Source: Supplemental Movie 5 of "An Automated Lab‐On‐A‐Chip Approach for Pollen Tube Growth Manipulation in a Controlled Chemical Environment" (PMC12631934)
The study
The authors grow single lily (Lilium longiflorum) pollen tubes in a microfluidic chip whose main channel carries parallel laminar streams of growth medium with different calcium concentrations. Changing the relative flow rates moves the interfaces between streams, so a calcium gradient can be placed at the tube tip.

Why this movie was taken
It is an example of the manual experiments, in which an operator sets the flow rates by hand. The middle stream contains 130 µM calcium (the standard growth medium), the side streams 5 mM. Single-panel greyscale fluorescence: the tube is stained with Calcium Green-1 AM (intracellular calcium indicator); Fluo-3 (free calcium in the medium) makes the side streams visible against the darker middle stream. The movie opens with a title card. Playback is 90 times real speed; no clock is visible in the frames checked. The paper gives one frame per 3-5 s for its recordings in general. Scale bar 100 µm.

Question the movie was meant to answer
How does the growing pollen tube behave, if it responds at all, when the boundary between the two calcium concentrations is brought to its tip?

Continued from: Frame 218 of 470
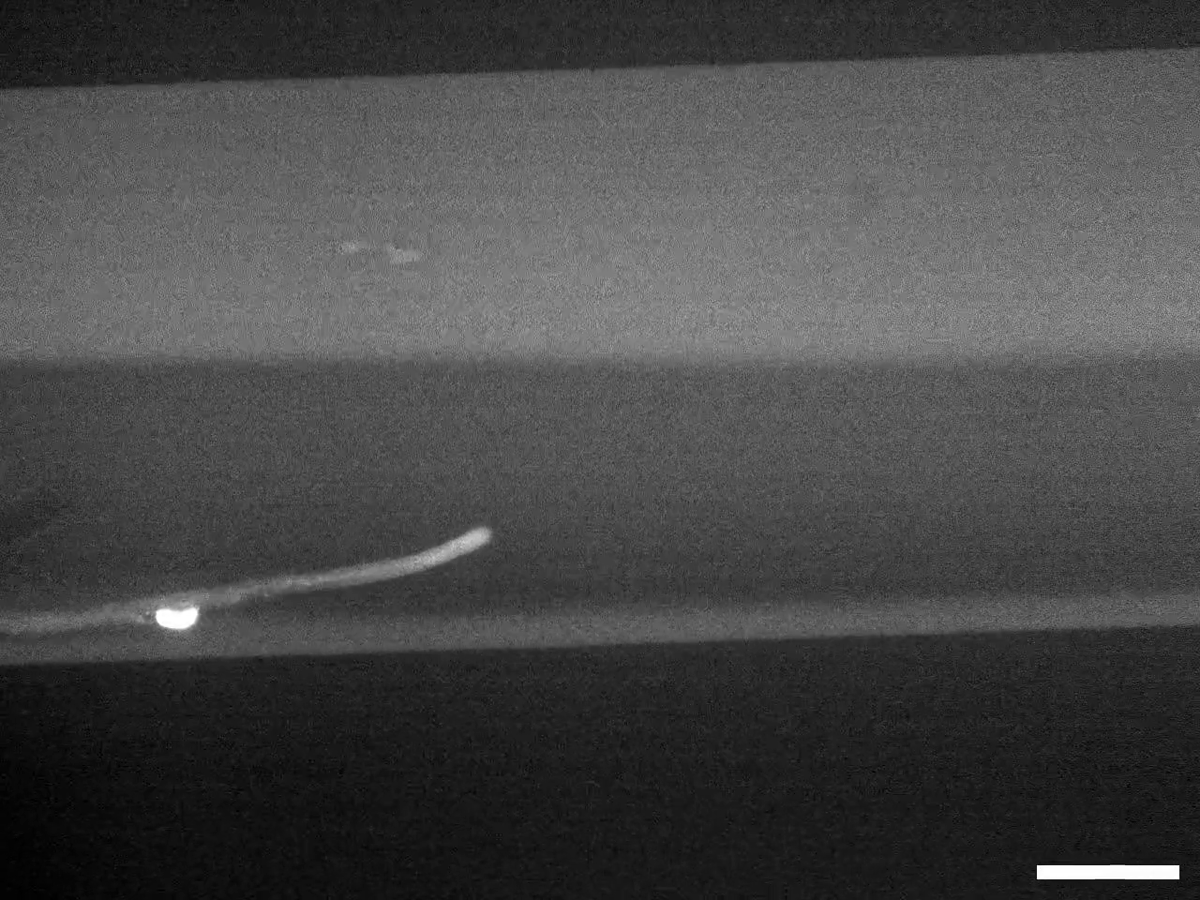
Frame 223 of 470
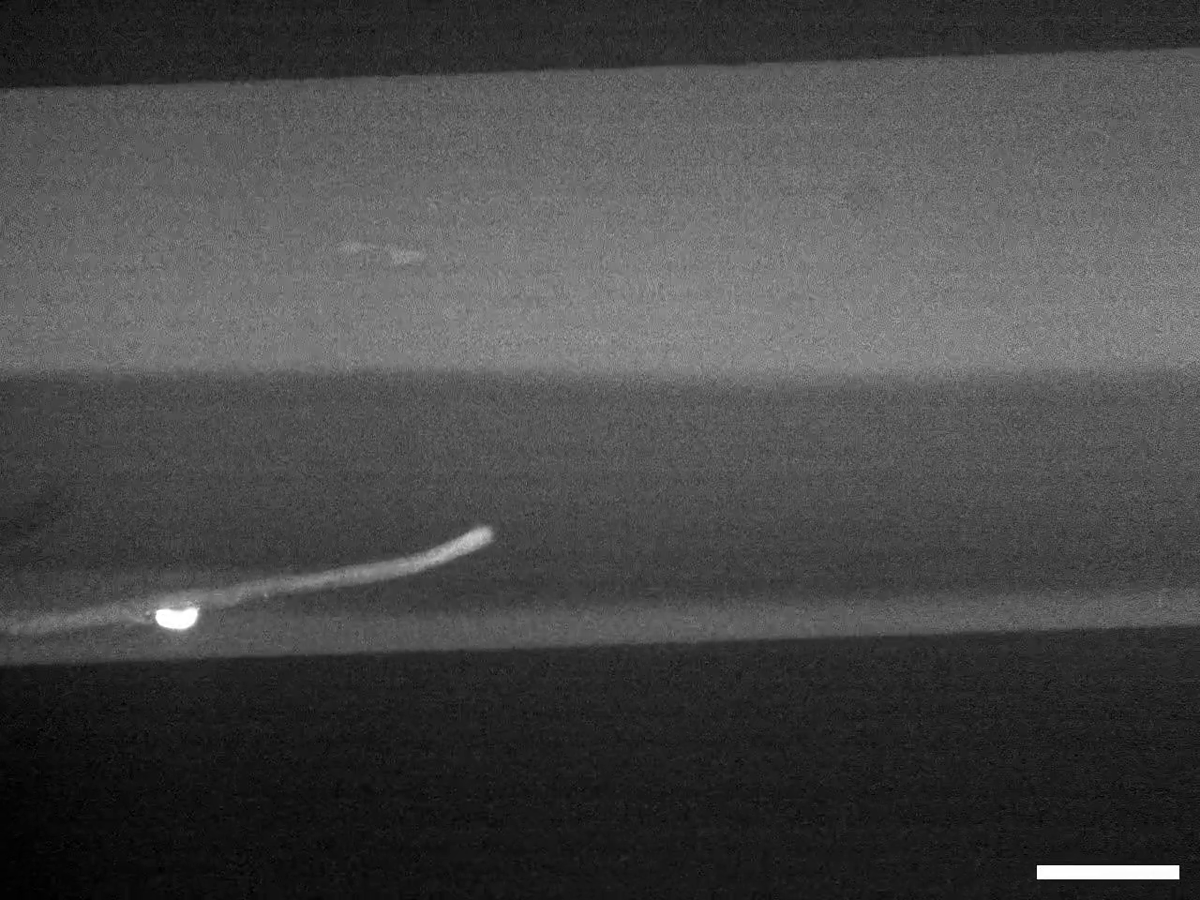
The pollen tube carries on growing along its curved path while the fluid around it settles into a new arrangement. The apex advances about 2 µm over five frames, close to the resolution limit but in line with its earlier pace, and its heading does not change. The polarity and wall yielding behind the bend therefore probably persist without any new cue.

The far Fluo-3-marked 5 mM boundary comes about 10 µm closer, mostly in the first frame and then only creeping, and now lies roughly 110 µm from the tip. This looks like the tail of the flow adjustment. The nearer stream still washes on and off the older shank from one frame to the next, so no lasting retreat followed the step. That matters little for steering, because the wall there is set, and the nearer edge stays about 55-60 µm from the tip.

The dome remains in standard medium, so its response to the far boundary is still untested. Calcium Green-1 shows no clear change.

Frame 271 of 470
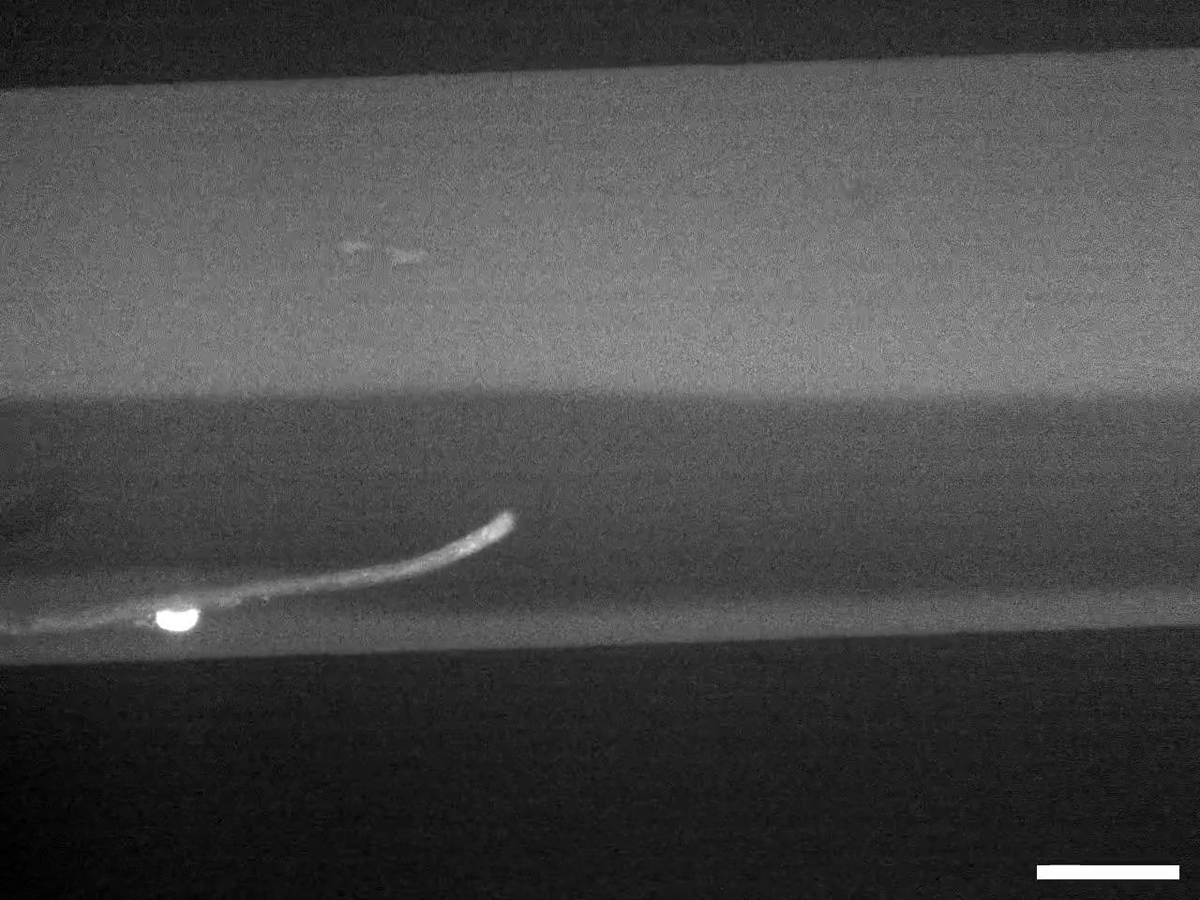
The pollen tube keeps steering away from the nearer 5 mM stream and growing steadily. The apex adds about 19 µm, roughly 0.08-0.13 µm/s at the usual frame interval. The newest wall points about 35° from the channel axis, and late in the interval the dome itself begins to hook more steeply toward the far stream. A bias in vesicle delivery or wall yielding across the dome is therefore still active. The nearer visible edge is now about 70 µm away, which makes continued repulsion by that stream a weaker, though not excluded, explanation.

The far 5 mM boundary wavers for most of the interval, then steps about 10-15 µm closer late on, probably another flow adjustment. Growth and these shifts together leave it about 85-90 µm from the tip, still too far to be a direct test. The nearer stream stops flickering and settles around the older shank, and the shank begins to drift some 2-3 µm toward the nearer wall. Passive bending of set wall can therefore now contribute to the tube's shape, but in the direction opposite to the tip's turn.

The distal cytoplasm looks more patchy in Calcium Green-1, with bright spots behind the apex that vary between frames. These are probably dye-loaded organelles carried by streaming, or a focus change, rather than a tip calcium rise.

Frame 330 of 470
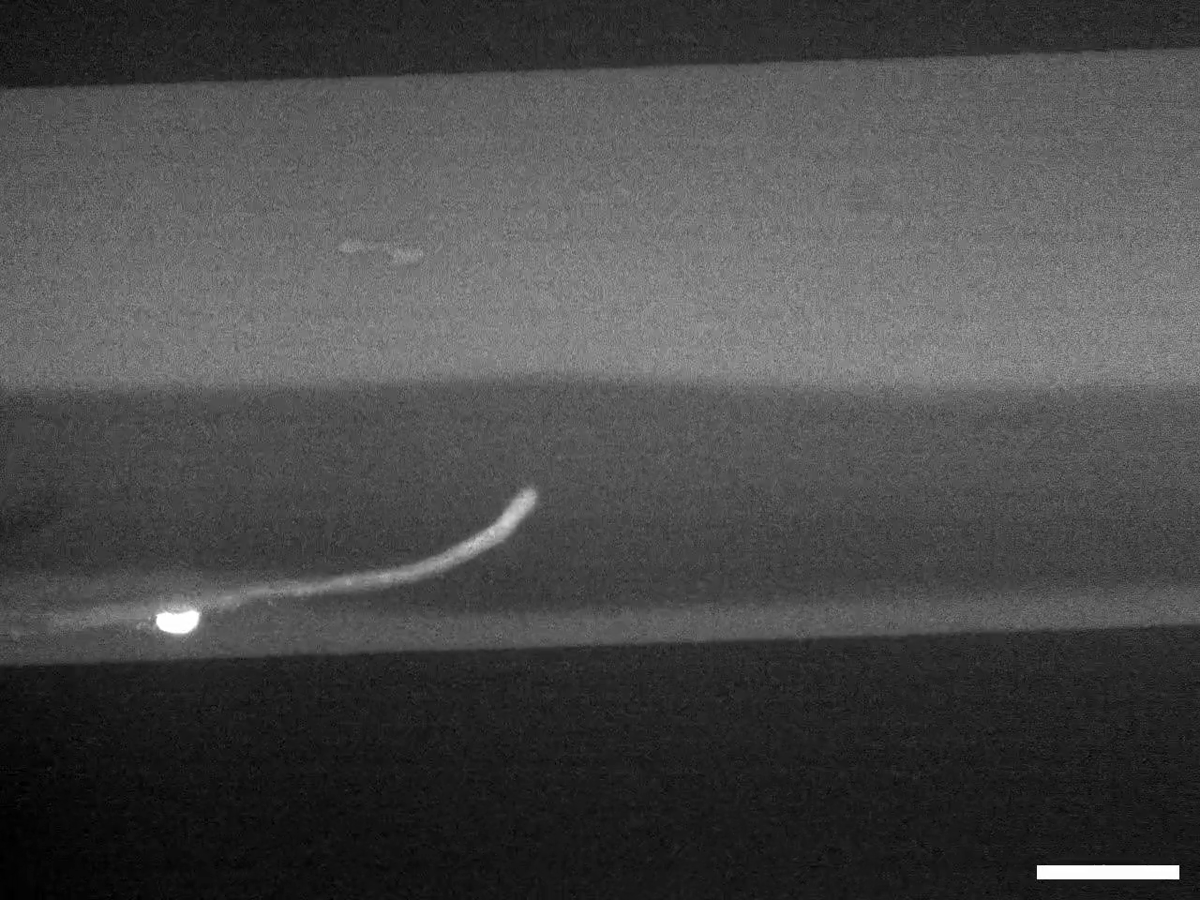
The pollen tube turns further early in this interval, then holds the new heading. The hook at the dome develops into a distinct elbow over about the first 20 frames, and the newest wall then runs at about 45-50° from the channel axis, up from 35°. A bias in vesicle delivery or wall yielding toward the far-stream flank was therefore strong for a minute or two and then relaxed, while the polarity it had set was kept. The apex adds about 23 µm, roughly 0.08-0.13 µm/s at the usual frame interval, so turning still costs no measurable growth.

The cue remains unclear. The dome is roughly midway between the two streams, about 80 µm from the far edge and 85-90 µm from the nearer. The far Fluo-3-marked 5 mM edge bows away by several micrometres only opposite the tip, while its distant parts hold, so the tube, now lying more across the channel, probably diverts the flow. Attraction to far calcium would fit the direction, yet a gradient reaching that distance across flowing medium seems doubtful; an intrinsic or self-sustaining asymmetry is at least as likely.

The older shank drifts about another 3 µm toward the nearer wall, opposite to the turn. Calcium Green-1 remains slightly uneven behind the apex, with no resolved tip asymmetry.

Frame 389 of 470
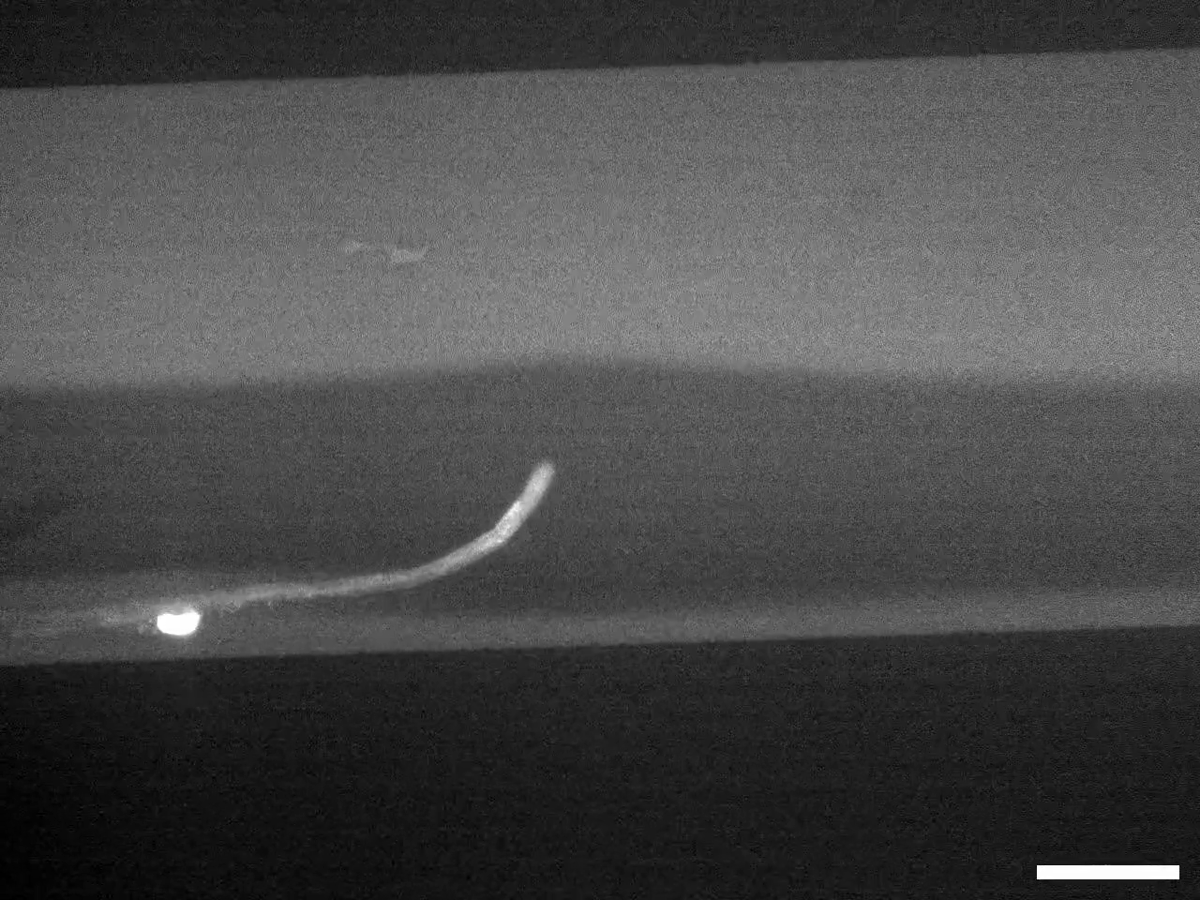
The pollen tube keeps turning toward the far 5 mM stream: the apex adds about 21 µm, and its newest wall now points some 55-60° from the channel axis. At the usual frame interval that is roughly 0.07-0.12 µm/s, at most slightly slower than before, so vesicle supply still supports both growth and steering.

Despite this advance, the dome gets only slightly closer to the far Fluo-3-marked edge, which remains about 70-75 µm away. Opposite the tip the edge recedes about 10 µm more, while its distant parts shift by only a few micrometres, so it now bows away by some 13-18 µm. This deepening bow strengthens the case that the tube diverts the flow and so reshapes its own calcium environment. The older shank creeps another 1-3 µm toward the nearer wall.

The dome therefore still meets no visible step, and attraction and self-sustained asymmetry remain unresolved. Calcium Green-1 patches brighten about 40-60 µm behind the apex, more like organelles or focus than a tip calcium signal.

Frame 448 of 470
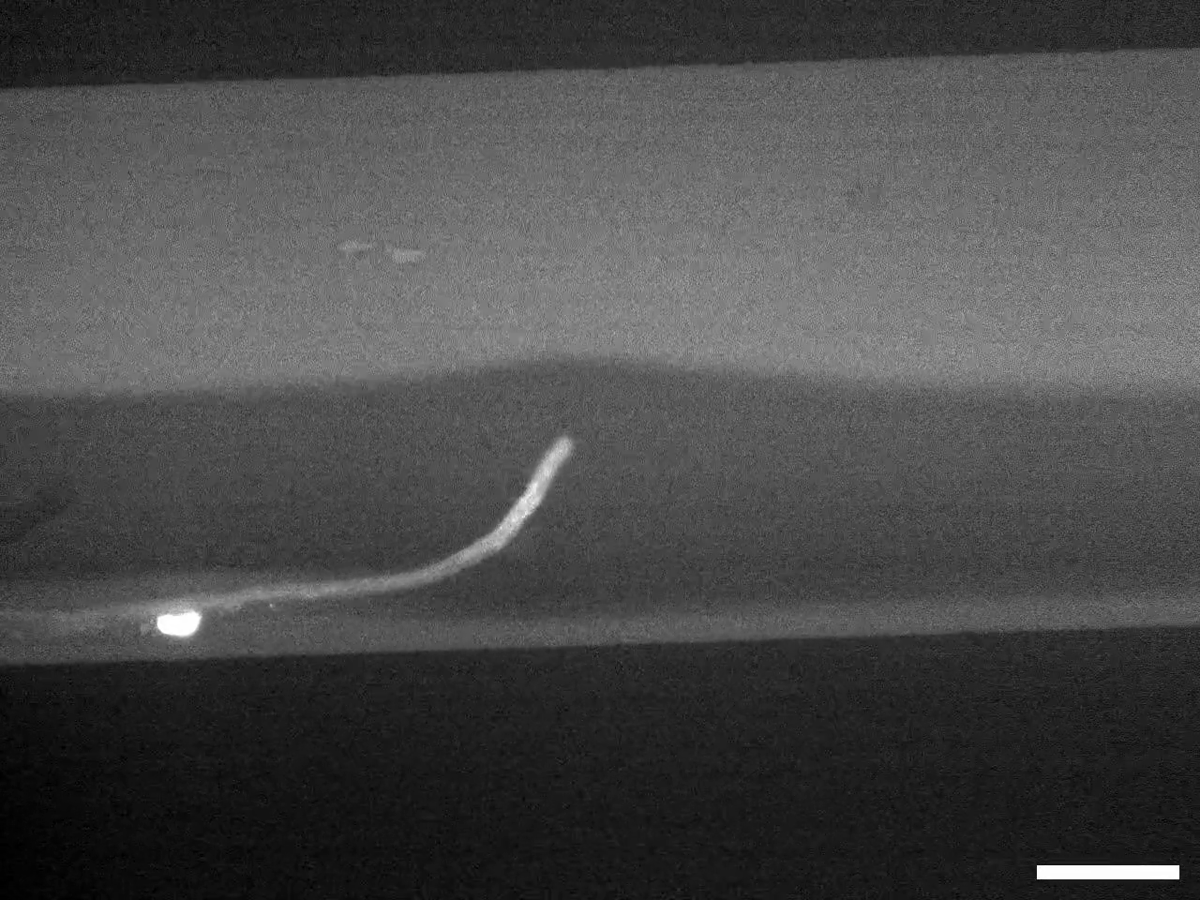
The pollen tube keeps growing toward the far 5 mM stream, but it has stopped turning more steeply. The apex advances steadily by about 22 µm, roughly 0.07-0.12 µm/s at the usual frame interval. Its path lies about 50° from the channel axis, slightly shallower than the 55-60° wall just behind, so the tube now has a faint reverse curve near the tip. The bias in vesicle delivery or wall yielding has therefore probably relaxed or weakly reversed, though ordinary wandering could do this.

The turn eases as the dome comes within about 60 µm of the far Fluo-3-marked edge, which fits poorly with simple attraction that strengthens with proximity. Weak repulsion is possible, but no visible step touches the dome. The edge bows further, its distant parts edging in about 3 µm while the part opposite the tip recedes about 6 µm, which strengthens the case that the tube diverts the flow. The older shank drifts up to 2 µm more toward the nearer wall.

Calcium Green-1 patches still flicker behind the apex, without a resolved tip asymmetry.

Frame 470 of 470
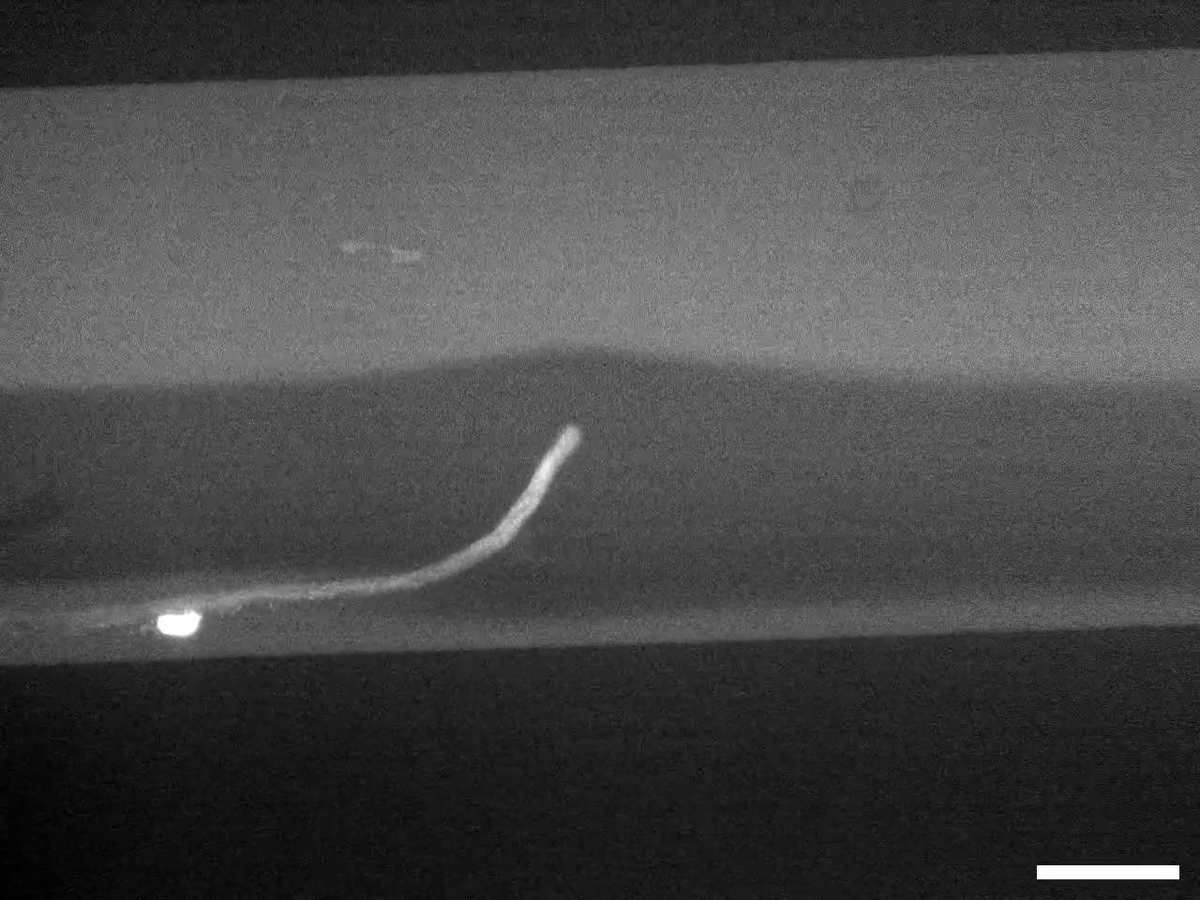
The pollen tube is still growing when the movie ends, with its heading nearly unchanged. The apex adds about 8-9 µm, roughly 0.08-0.13 µm/s at the usual frame interval, at some 50-55° from the channel axis. The faint reverse curve stays recorded in the wall behind it, so vesicle delivery and yielding are probably close to balanced across the dome again. The far 5 mM edge recedes about 3-5 µm along its length and up to 8 µm opposite the tip, probably a small flow drift in addition to the tube's diversion, leaving the dome 55-60 µm short of it.

Over the movie the tube adds roughly 150 µm and turns about 40° away from the nearer stream without slowing. The only visible contact between high calcium and the dome is the early brush, on the flank from which the tube later turned away. In two other tubes filmed in this study, with 10 and 20 mM side streams, the tip also turned away from a nearby boundary, so repulsion now seems likelier than attraction. This movie alone does not settle whether calcium steered the tube; Calcium Green-1 never shows a tip asymmetry to decide.

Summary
A lily pollen tube elongates only at its apex, where turgor stretches soft wall supplied by exocytosis. Uneven delivery or yielding across the dome steers the cell. Tip calcium accompanies growth and may help organise exocytosis, while external calcium can also stiffen pectin. Times assume 3-5 s per frame, counted from the first view (frame 61). The tube first grew straight in 130 µM medium. The nearer 5 mM stream then bathed one flank of its dome for about eight frames (67-74, some 25-40 s). A shallow curve was suspected at frame 139 and clear by frame 198 (7-11 min). A sharper elbow formed around frames 260-290, taking the heading to 45-50°. It peaked near 55-60° at frame 389, then eased slightly to 50-55° until frame 470 (20-34 min). The tube added roughly 150 µm at about 0.07-0.13 µm/s without a visible stall. From about frame 220 the older shank also drifted about 10 µm toward the nearer wall, opposite to the turn, so not all of the final shape records growth.

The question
Partly answered. The tube tolerates brief high-calcium contact and later turns about 40-45° away from the nearer 5 mM stream, toward the far one, while still growing (frames 96, 198, 330, 389, 470). The only visible contact came between frames 66 and 78, on the flank the tube later turned away from, and brought no immediate bend. Turning continued while both edges lay tens of micrometres away, and the far edge still stood 55-60 µm off at the end. The study's companion movies make repulsion the likelier reading. With 20 mM side streams, a tube whose tip was approached by a boundary turned gradually away over many minutes, then levelled off beside the opposite stream (Movie 7). With 10 mM, a tip that grew into a boundary kinked away from it (Movie 3). Delayed or distant repulsion therefore fits best here, but intrinsic wandering is not excluded. Neither this movie nor those companions is a uniform-calcium control, and Calcium Green-1 resolves no tip asymmetry.

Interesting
1. The tube turns for many minutes with no visible boundary at its dome, then straightens. Polarity may sustain itself after a brief cue, the cell may sense a boundary at a distance, or it may drift without one. The persistence is clear, its cause is not. Compare many tubes given timed calcium pulses, sham flow changes or uniform medium, and image Rho GTPase activity at the tip.

2. The far boundary bows away opposite the tip as the tube crosses the channel (frames 271-470). The cell probably diverts the flow and so alters the gradient it meets. I am fairly confident. Tracer beads, flow modelling and an inert fibre of the same shape could test it.

3. Calcium Green-1 signal in the distal tube rises by about half or more between frames 96 and 207, as the bend begins, then stops rising near the apex. It is not tip-focused, so dye loading or focus may explain it; I am confident of the rise, unsure of its meaning. A ratiometric calcium sensor, with a calcium-insensitive dye alongside, would separate these.

